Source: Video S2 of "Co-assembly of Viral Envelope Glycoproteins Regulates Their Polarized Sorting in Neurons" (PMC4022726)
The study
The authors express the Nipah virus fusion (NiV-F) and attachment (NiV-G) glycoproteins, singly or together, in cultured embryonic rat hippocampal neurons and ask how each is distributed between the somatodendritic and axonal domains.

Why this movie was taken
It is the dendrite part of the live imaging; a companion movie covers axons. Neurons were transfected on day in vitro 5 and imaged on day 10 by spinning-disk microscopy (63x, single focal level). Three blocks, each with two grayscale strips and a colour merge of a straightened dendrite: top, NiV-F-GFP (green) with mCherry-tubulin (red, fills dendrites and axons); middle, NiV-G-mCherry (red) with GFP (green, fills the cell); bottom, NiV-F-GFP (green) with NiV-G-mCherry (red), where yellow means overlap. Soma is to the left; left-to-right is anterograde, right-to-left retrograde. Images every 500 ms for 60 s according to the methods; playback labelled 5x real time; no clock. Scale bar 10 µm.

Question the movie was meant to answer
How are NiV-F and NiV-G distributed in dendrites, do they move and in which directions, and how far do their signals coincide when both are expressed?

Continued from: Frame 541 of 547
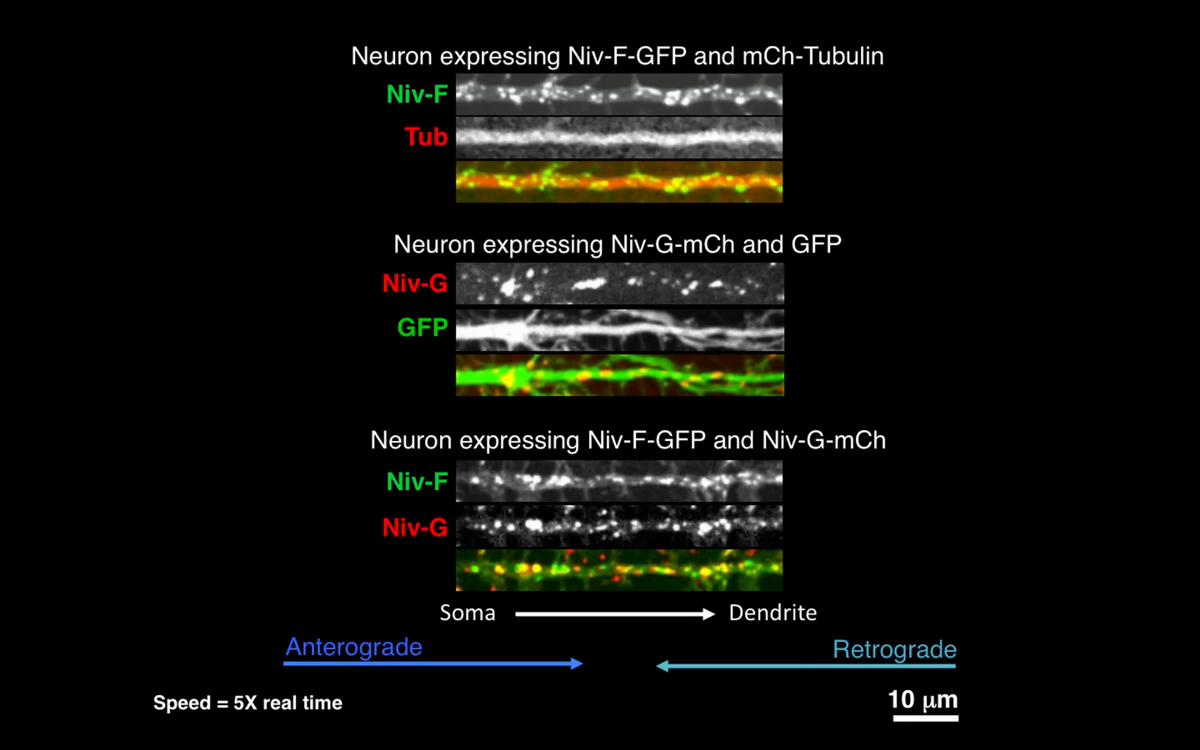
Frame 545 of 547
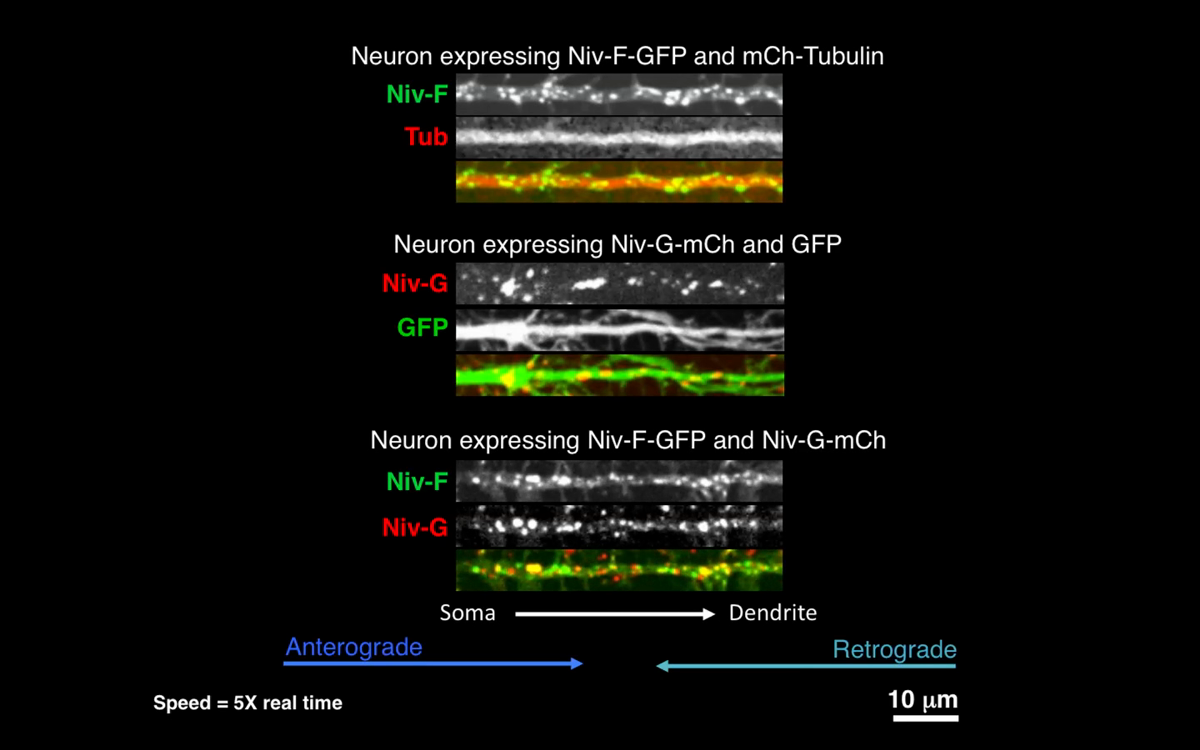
In the proximal group of the co-expressing dendrite, the returning shared compartment closes up against its stationary partner once more. Over about a second the two bodies, each carrying F and G, go from just touching to one elongated body about 2 µm long, in F and in the overlay alike. The G strip on its own runs about a second ahead of F, so the two round G bodies it already shows, about 2 µm apart, are probably the next moment, when the pair parts again. That would make this contact as brief as the earlier ones, and it gives no evidence that F and G separate from each other. The approach extends the outward turn of a carrier that had waited on the soma side, again showing that one compartment can reverse.

The bright shared compartment beyond the central shaft keeps its place, supporting the pause after its outward step. F puncta in the central shaft shift slightly, but none makes a traceable run. The dendrites expressing F or G alone remain held stills, so they add nothing.

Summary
Dendrites carry NiV-F and NiV-G in many membrane compartments, probably endosomes, lysosomes or secretory carriers. Most pause at longer-lived stations, while others make motor-driven runs both ways along a stable shaft. The blocks play in turn; times assume about three frames per second of imaging, or roughly a minute per block.

NiV-F alone (frames 1 to 205) moves both ways: two inward runs of about 5 µm (frames 11–35 and 79–98, 0.6–0.8 µm/s) and slower outward creeping (109–150, about 0.2 µm/s). Its large distal cluster loosens by frame 137 (about 45 s) and brightens again by 205.

NiV-G alone (207 to 365) shows clear two-way traffic: an outward run of about 11 µm (228–248), carriers crossing in opposite directions (272–310), and an inward run of roughly 8 µm near 1 µm/s (341–365).

Together (367 to 545), shared carriers run outward across the central shaft (368–383, up to about 3 µm/s). One then travels about 20 µm inward (395–469, about 25 s including pauses), meets a stationary shared compartment, and repeatedly leaves and rejoins it. A distal shared compartment creeps 2.5 µm outward (494–526).

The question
Largely answered for these dendrites. Both proteins enter dendrites as puncta without their partner (frame 1), and each moves both inward and outward alone: F across frames 1–205, G across 207–365.

When co-expressed, about 55–70% of shaft puncta of each protein coincide with the other, against about 20% by chance; F-rich and G-rich ones persist (frames 1, 415, 459, 545). Joint movement is clear inward (395–469) and probable to clear outward (368–383, 412–416, 494–526).

Each condition is one dendrite, and crowding limits how many runs can be followed. In the companion axon movie, F alone shows only a few puncta in view whereas G alone shows about 50, and F puncta line the axon when G is present; so, in those single examples, F enters dendrites without G but hardly enters the axon.

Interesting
1. A carrier with both proteins repeatedly touches and leaves one stationary shared compartment (469–545). This could be brief exchange of content without full fusion, or vesicles simply passing. I am fairly confident of the contacts, not of exchange. Photoactivating one compartment, with Rab5, Rab11 and LAMP1 markers, would test this.

2. Cargo gathers at, and leaves, the same places (F alone, 69–205; co-expressed, 383–541). These may be tethering sites, branch-associated microtubule traps or endosomal hubs. I am fairly confident of the recurrence, not of the cause. Longer kymographs with microtubule, actin and synaptic markers, plus mild actin disruption, would help.

3. F-rich compartments stay beside shared ones without gaining much lasting G (391–545), so F may occupy two kinds of compartment. Apparent parting of F from G within a carrier is not supported: the G strip plays about a second ahead of the F strip, and the overlay shows them moving together. Confidence is moderate; simultaneous two-channel imaging with organelle markers would settle it.

